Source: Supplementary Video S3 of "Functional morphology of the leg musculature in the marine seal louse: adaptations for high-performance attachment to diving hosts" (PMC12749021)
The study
The authors compare the legs and leg muscles of the seal louse Echinophthirius horridus, a wingless parasitic insect living in the fur of harbor and grey seals, with those of the human head louse, using X-ray microtomography and confocal microscopy. They also film live seal lice on different substrates: polishing papers of three roughnesses, seal hair and human hair.

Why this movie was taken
It is part of the substrate tests. A live, untreated seal louse is free to move on a bundle of seal hairs, which are strongly flattened in cross-section. Single view, brightfield stereomicroscope, natural colour, no fluorescent marker. The louse has three pairs of legs on the thorax, each ending in a claw. Recordings were made at 25 frames per second; playback speed and scale are not stated.

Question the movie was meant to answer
How, if at all, does the louse move and use its legs on this substrate?

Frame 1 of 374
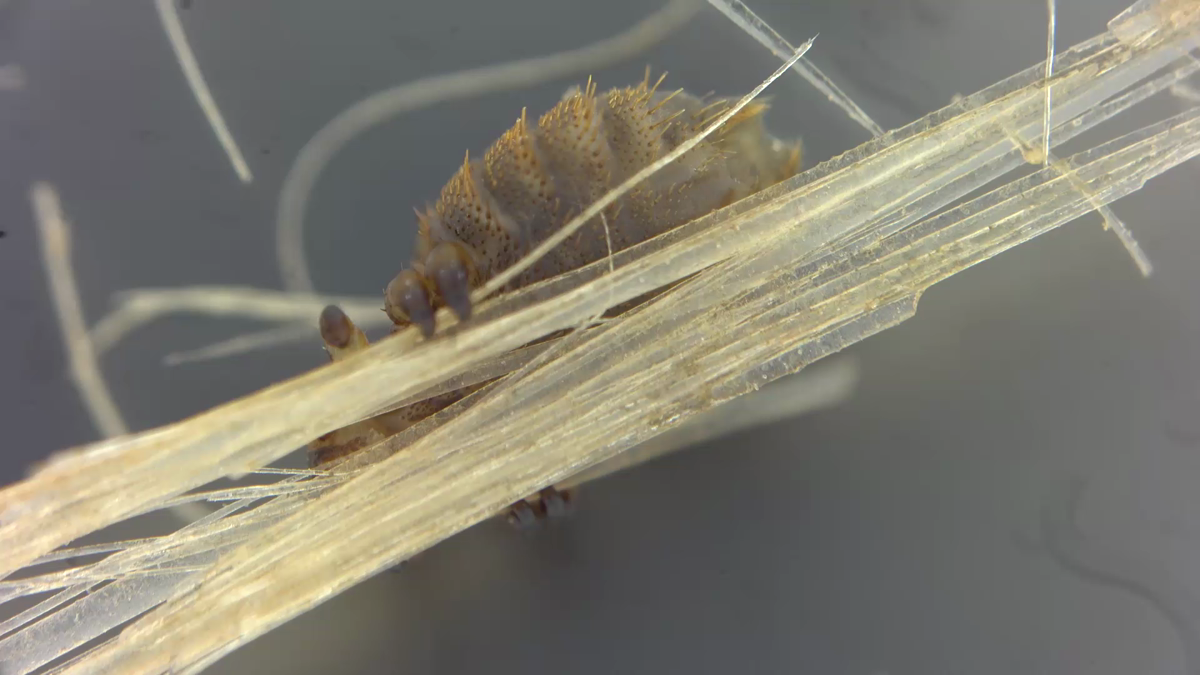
The seal louse is a wingless blood-feeder that must stay attached to a diving host, and its legs are its anchors. In sucking lice generally, flexor muscles in the leg pull on a tendon that draws the claw against the tibia, closing a clamp around hair. Walking requires each clamp to open, reach and close again while the other legs hold. The test here is whether the louse can do this on seal hair, whose flattened shafts offer a broad face and thin edges rather than a round rod.

The louse is now gripping the bundle from its far side, with its body roughly along the hairs. Two stout, dark leg ends on one flank of the thorax bend over the edge of the upper strand, while dark leg tips emerge beyond the bundle's opposite edge, so the animal probably straddles the hairs with both sides. Nearer the head end, a dark-tipped appendage, probably a foreleg, stands clear of the hair, apparently without a hold. The front of the body shows through a gap between strands, and the spiny, segmented abdomen trails behind, free of the bundle along its upper side. A single frame cannot tell whether this is a resting clasp or a moment within a step.

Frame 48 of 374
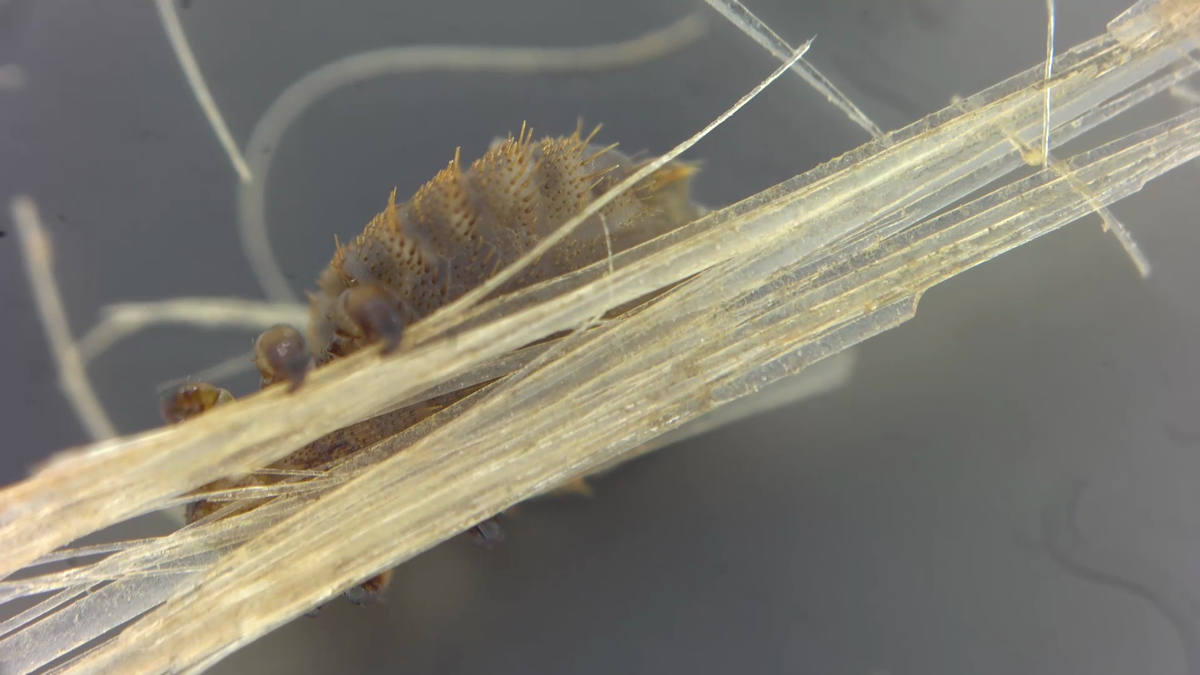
The louse is walking head-first along the seal hair, so the first frame was a moment within a step rather than a resting clasp, and its raised foreleg was in swing. The foreleg and midleg on the visible flank move ahead first, while the hindleg claw stays on one spot and the body advances past it. The hindleg then swings up beside the midleg, and the midleg and foreleg reach forward again in turn, a back-to-front wave. Leg tips beyond the opposite edge also advance, but left-right coordination is not resolved.

Planted claws hold without obvious slip, so the hooks are probably catching strand edges. In insects generally, a muscle flexes the claw by a tendon and elastic recoil opens it; here that would let each clamp release while neighbouring legs carry the load. The abdomen moves forward by about a quarter of its length without obvious waves of contraction, suggesting the legs tow it.

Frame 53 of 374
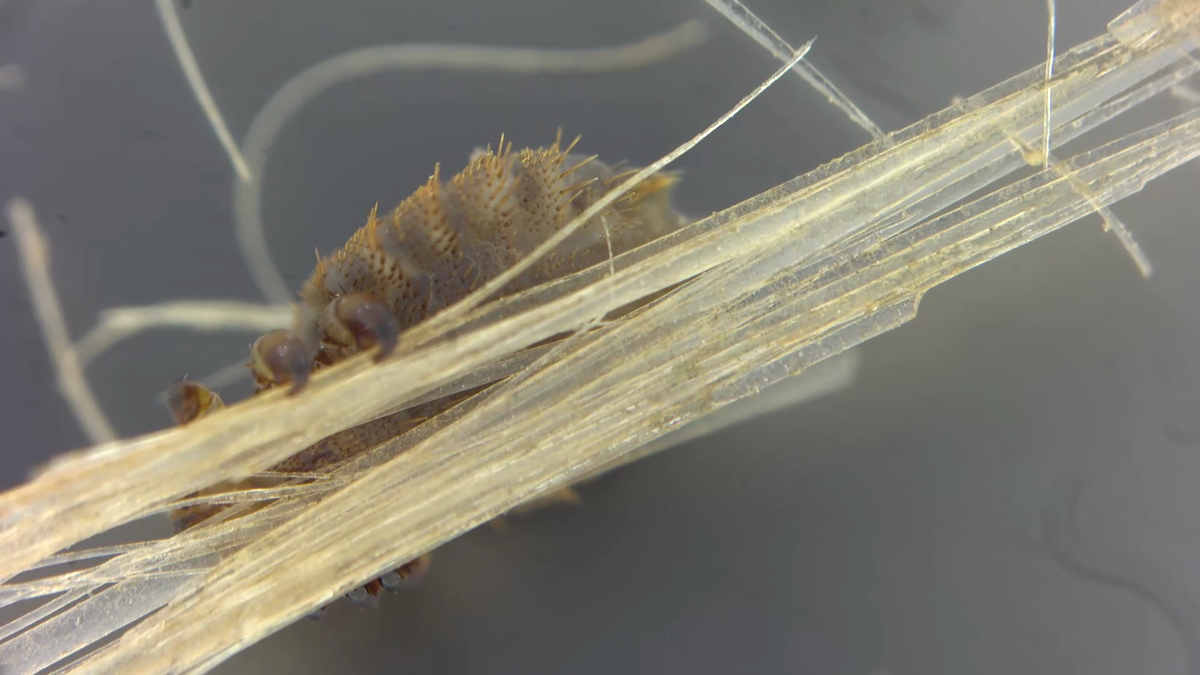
The louse is in a power stroke on its visible flank while a leg on the opposite side swings. The midleg and hindleg claws stay fixed on the strand edge as the thorax and abdomen slide forward past them, so these two legs are probably hauling the body by bending and rotating at their upper joints while the claws stay flexed. The abdominal segments travel together with little change in spacing, which supports towing.

Beyond the other edge, a trailing leg, probably the hindleg, leaves its place, briefly drops from view, then reappears close behind the leg ahead of it and stays there. This takes about three frames, roughly 0.12 s if playback is real time. The leg ahead barely moves, so it is probably holding.

This gives a first glimpse of left-right coordination: one side can bear load while an opposite leg steps. One swing cannot establish a regular alternating gait, and the far claw's grip remains hidden.

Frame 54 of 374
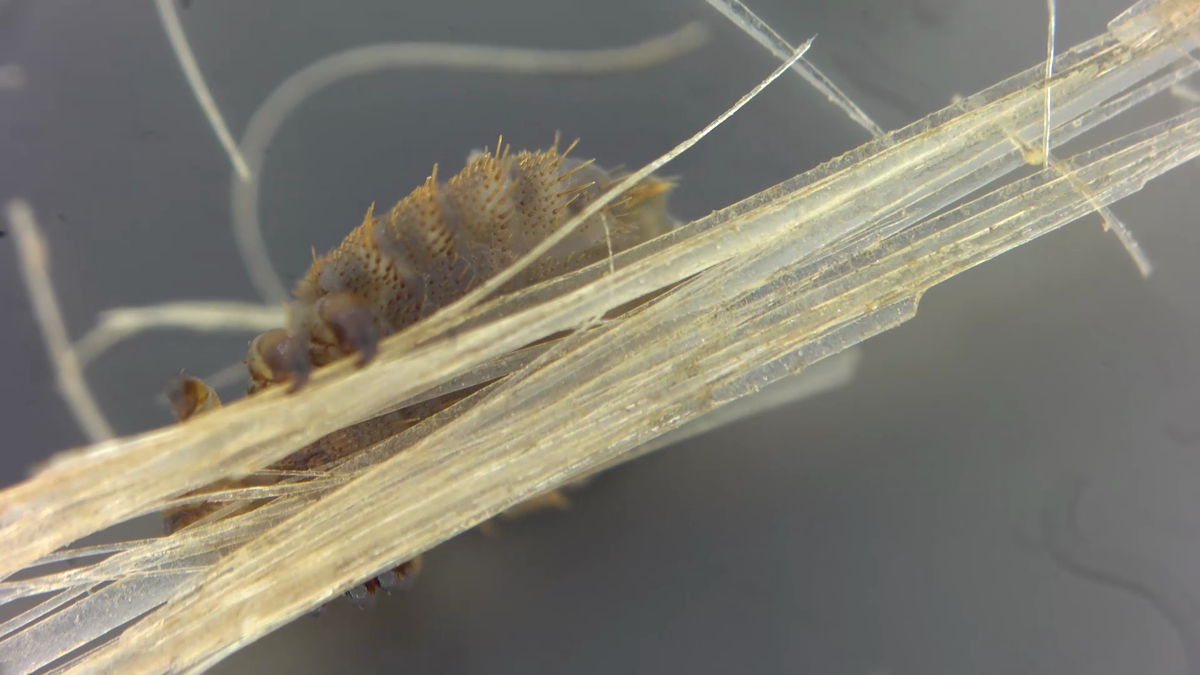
The louse is switching its hindleg on the visible flank from hauling to stepping. This claw held one spot through the power stroke, but now it moves forward along the strand toward the midleg, and farther than the trunk does, so the leg is swinging rather than being carried along. The midleg claw barely shifts and the foreleg stays in place, so these two probably keep the front of the body anchored. The head and abdomen creep ahead only slightly.

This swing begins just after the far trailing leg finished its own. If that was the opposite hindleg, the pair are stepping in alternation, so one hind clamp is secured before the other is freed. It also fits a new back-to-front wave starting on the visible flank.

The claw stays strongly curved as it moves. It probably opened only enough to slide free of the strand edge, though the gap between claw and tibia is not resolved.

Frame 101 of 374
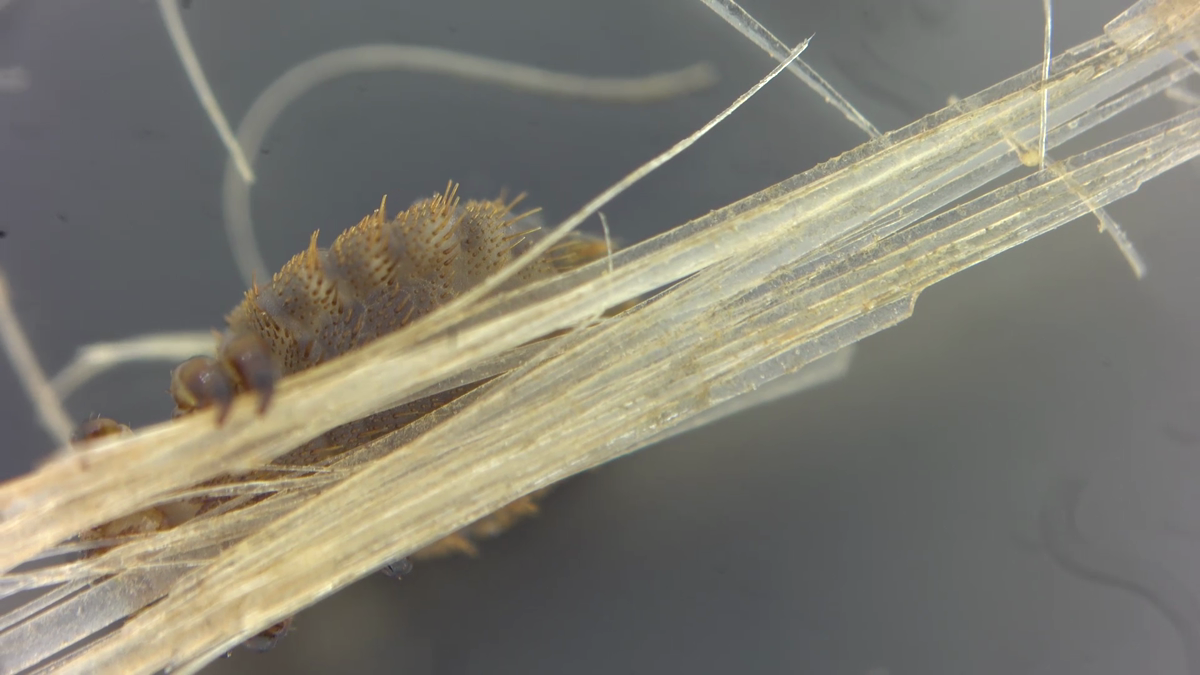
The louse completes one full stepping cycle on its visible flank, and its legs now swing singly in fore-mid-hind order rather than in the earlier back-to-front wave, so the sequence is flexible. After the hindleg settles beside the midleg, the foreleg lifts high, reaches ahead and comes down on the strand. The midleg then closes up behind it, the hindleg arcs clear of the hair to land beside the midleg, and within about three frames the foreleg lifts again. In stick insects a leg is unloaded, and tends to lift, when the leg behind it touches down (PMC5740276), so a similar load cue is possible here.

At each moment at least one of these claws is hooked over the strand edge, and the planted midleg and hindleg claws hold nearly still while the trunk passes; hooking thin edges probably suffices without encircling a shaft. The cycle takes about 30 frames, some 1.2 s if playback is real time.

On the far side, the trailing leg holds one spot throughout, while the leg ahead of it, probably the midleg, steps just after the near foreleg's last reach. A foreleg and the opposite midleg may therefore swing nearly together.

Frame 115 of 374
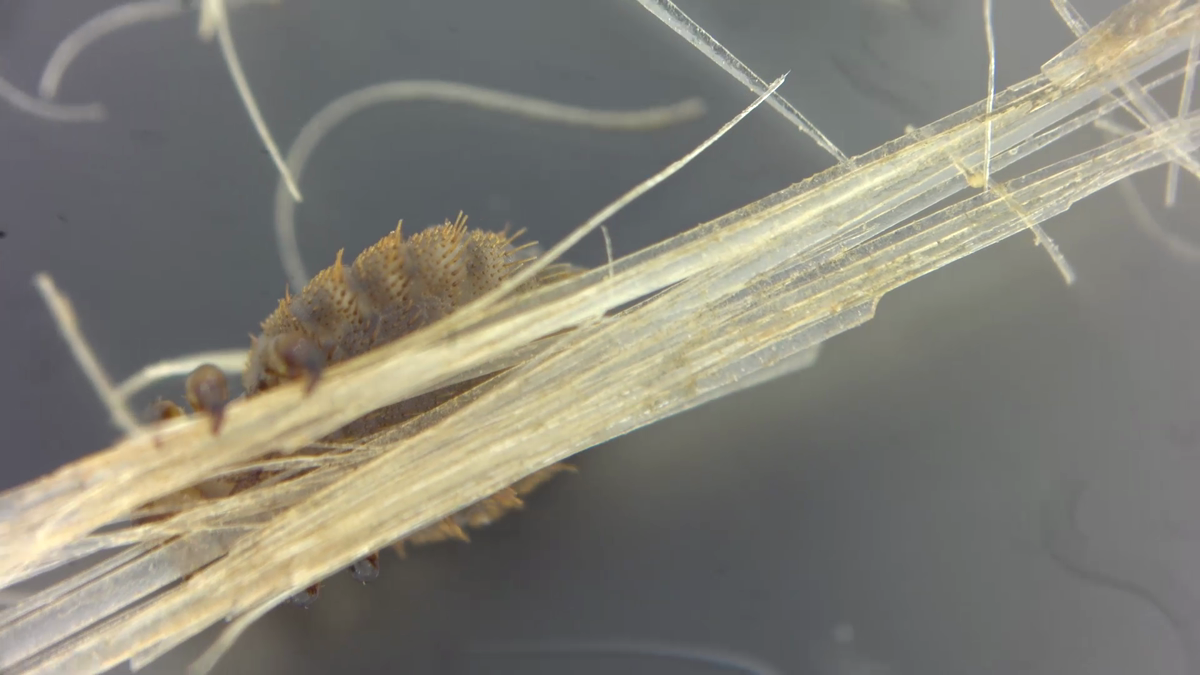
The louse is resetting its holds one leg at a time while its trunk creeps only slightly ahead. Beyond the bundle's opposite edge, a trailing leg swings forward first and settles close behind the leg ahead of it, which stays put. Only a few frames later does the midleg on the visible flank release, stepping forward in about three frames from beside the hindleg to just behind the foreleg. The planted foreleg and hindleg claws stay near their places on the strand (the view zooms out, so positions are judged against the hair).

The far leg is thus down before the near midleg lets go, giving a second case of a swing on one side being followed by one on the other. This probably limits how many clamps are open together. The midleg claw remains hooked in outline at landing, but its flexor contraction is inferred. The widened gap between midleg and hindleg fits the fore-mid-hind order, leaving the hindleg likely to step next.

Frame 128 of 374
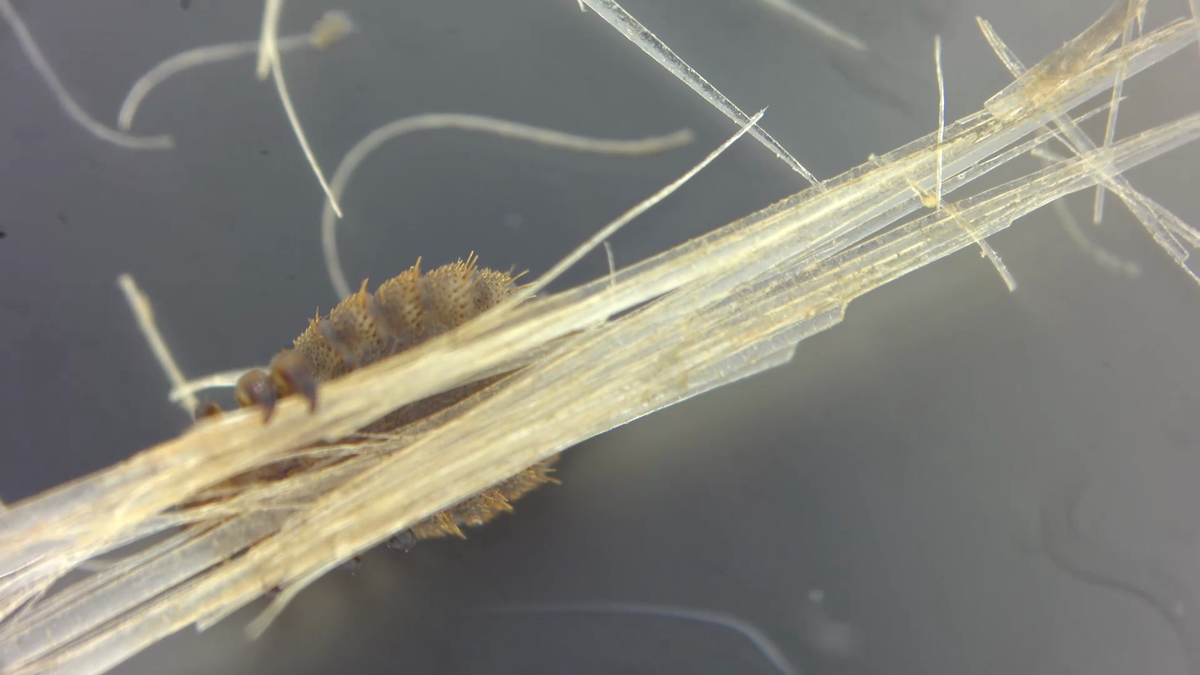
The louse completes another stepping cycle on its visible flank, and the hindleg follows the midleg as expected from the fore-mid-hind order. Its claw leaves the trailing hold, swings forward over about four frames (some 0.16 s if playback is real time) and lands hooked over the strand just behind the midleg. Meanwhile the midleg and foreleg stay in place against the hair, and the two far-side leg tips also keep nearly constant positions (allowing for the zoom-out), so these legs are probably carrying the load.

The three visible legs then stay bunched for several frames while the trunk edges ahead of the planted claws, so hauling has probably resumed with the hindleg flexed and sharing the pull. The brief swing and longer hold keep most clamps closed, which suits an animal that cannot afford to lose its hair. At the end, the foreleg tip shifts forward and its claw is no longer clear at its old spot. This may be the next release, but it is too early to be sure.

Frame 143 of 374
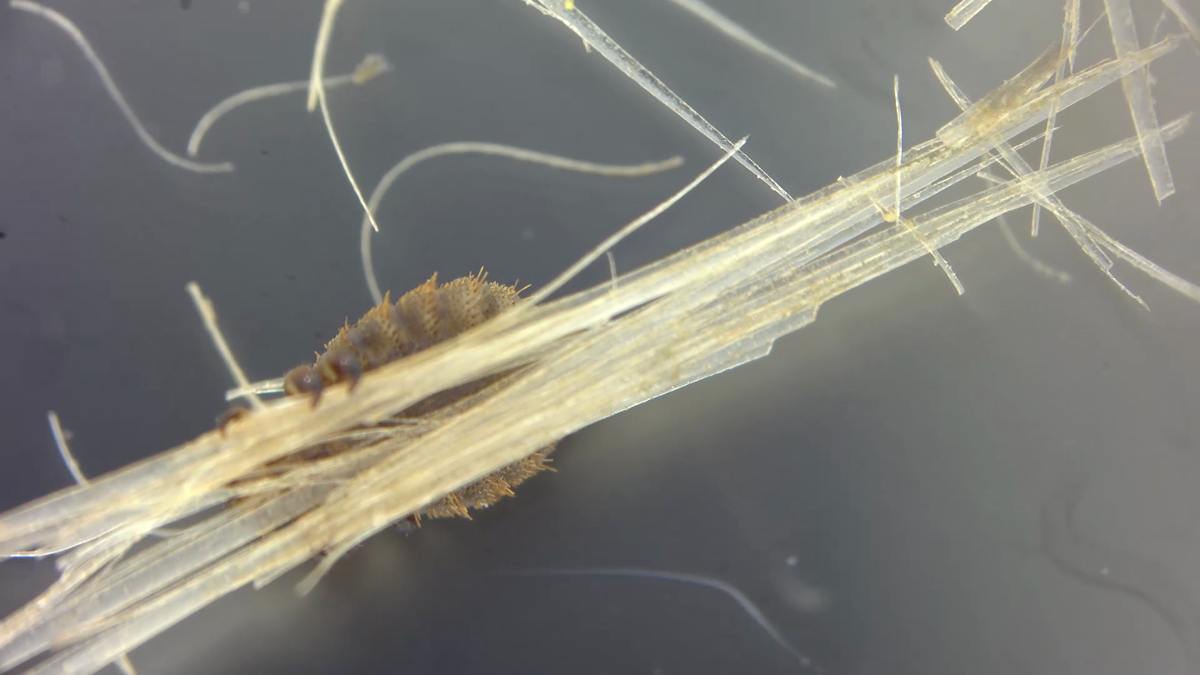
The louse is renewing its front hold: the foreleg does step next after the hindleg, which confirms the suspected release and again fits the fore-mid-hind order. This step is low and comes in two stages. The foreleg first shifts a short way ahead, pauses for about seven frames with its claw hidden behind the strand edge, then reaches farther and shows a curved claw hooked over the edge.

The far flank is busy at the same time. Its trailing leg closes up on the leg ahead during the foreleg's first shift, and that leading leg, probably the midleg, then steps forward just as the foreleg makes its second reach. This again pairs a foreleg with the opposite midleg.

The near midleg and hindleg claws keep their places against neighbouring hairs while the trunk creeps forward by less than a tenth of the abdomen's length, so these two legs are probably carrying the body.

The pause contrasts with the earlier high, direct foreleg swing. The foreleg may be feeling for an edge, or waiting while opposite legs change hold; the hidden claw leaves this open. In other lice of this family the slender first legs have been suggested to serve a sensory role (PMC10770372).

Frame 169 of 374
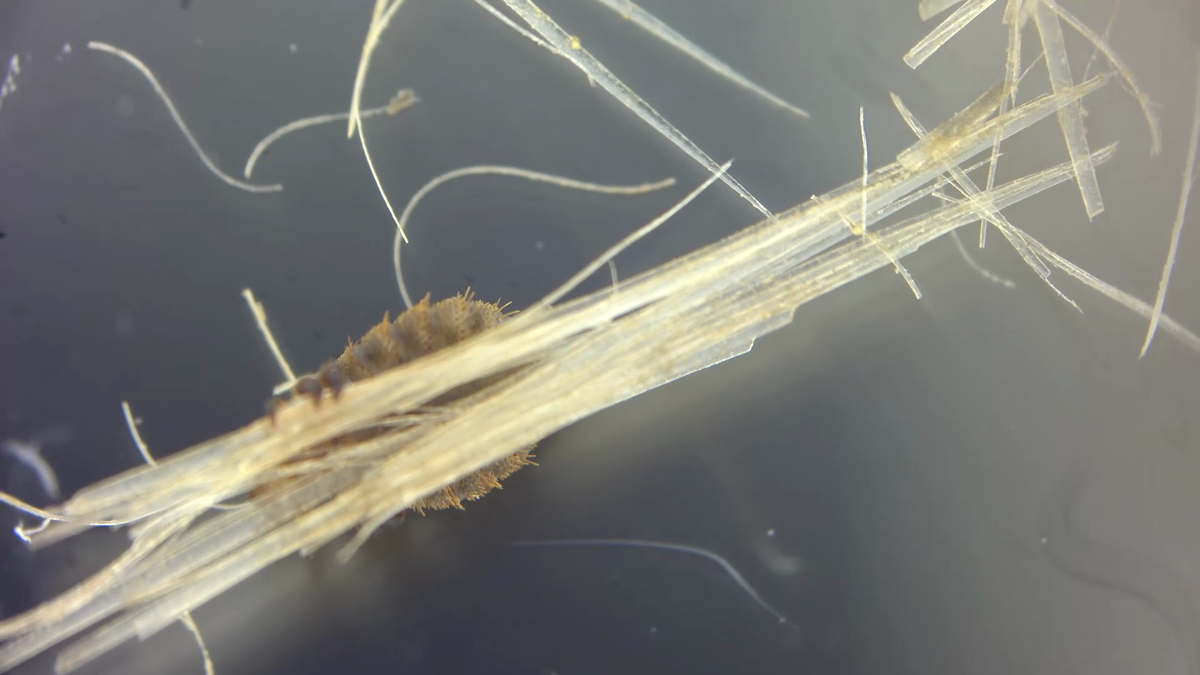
The louse is carrying its new front hold back along the visible flank, completing the fore-mid-hind cycle. With the foreleg claw hooked over the strand edge, the midleg releases and steps forward to just behind it, opening a clear gap from the hindleg. All three then stay nearly still for about eleven frames before the hindleg swings up beside the midleg within two or three frames. The foreleg keeps its place throughout, judged against fixed hairs because the view zooms out.

The rhythm has slowed. The hindleg follows the midleg by about 13 frames, against about 6 in the cycle before, and its own steps are now about 43 frames apart rather than about 30, while midleg steps are about 36 apart. The foreleg's earlier pause may account for some of the delay, which would fit each leg waiting for another hold to be secure; load-sensing in the leg is one possible cue, but the movie cannot show it.

The trunk keeps moving headward through these holds, by about a sixth of the abdomen's length, so the planted legs are hauling rather than merely holding. Soon after the near hindleg lands, a far trailing leg swings forward beside the abdomen, so the two hind clamps are again opened one after the other.

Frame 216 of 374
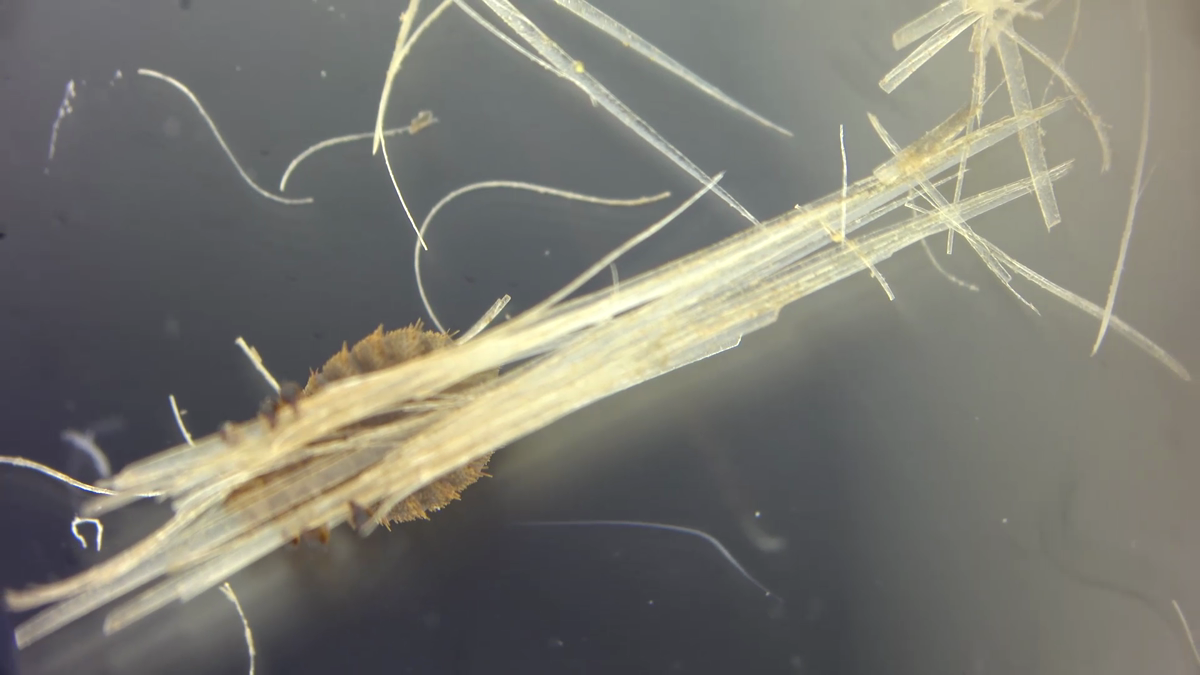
The louse completes another full fore-mid-hind cycle on the visible flank and begins the next, with its trunk moving well forward. From the bunched posture, the foreleg reaches ahead and hooks the strand edge. About 17 frames later the midleg lifts high and comes down behind it. The hindleg lifts last, and only as it lands does the foreleg release for its next reach.

The cycle is still slow: midleg and hindleg steps are each about 50 frames after their previous ones, some 2 s if playback is real time, and foreleg steps are about 34 frames apart. The slow-down was therefore not a delay at one poor hold.

The near hindleg does not hold firmly this time. Before its full lift it shuffles forward by nearly half a step and then creeps on, together with a loose hair lying along the strand beneath it and the stub beside it. Its claw has probably hooked this hair, which slides through the bundle and gives little anchorage.

On the far side a leading leg swings just as the near midleg does, the trailing leg steps next, and the leg between them, probably the midleg, swings together with the near hindleg and just before the near foreleg. Swings thus overlap across the body, roughly as in an insect tripod, rather than alternating strictly leg by leg.

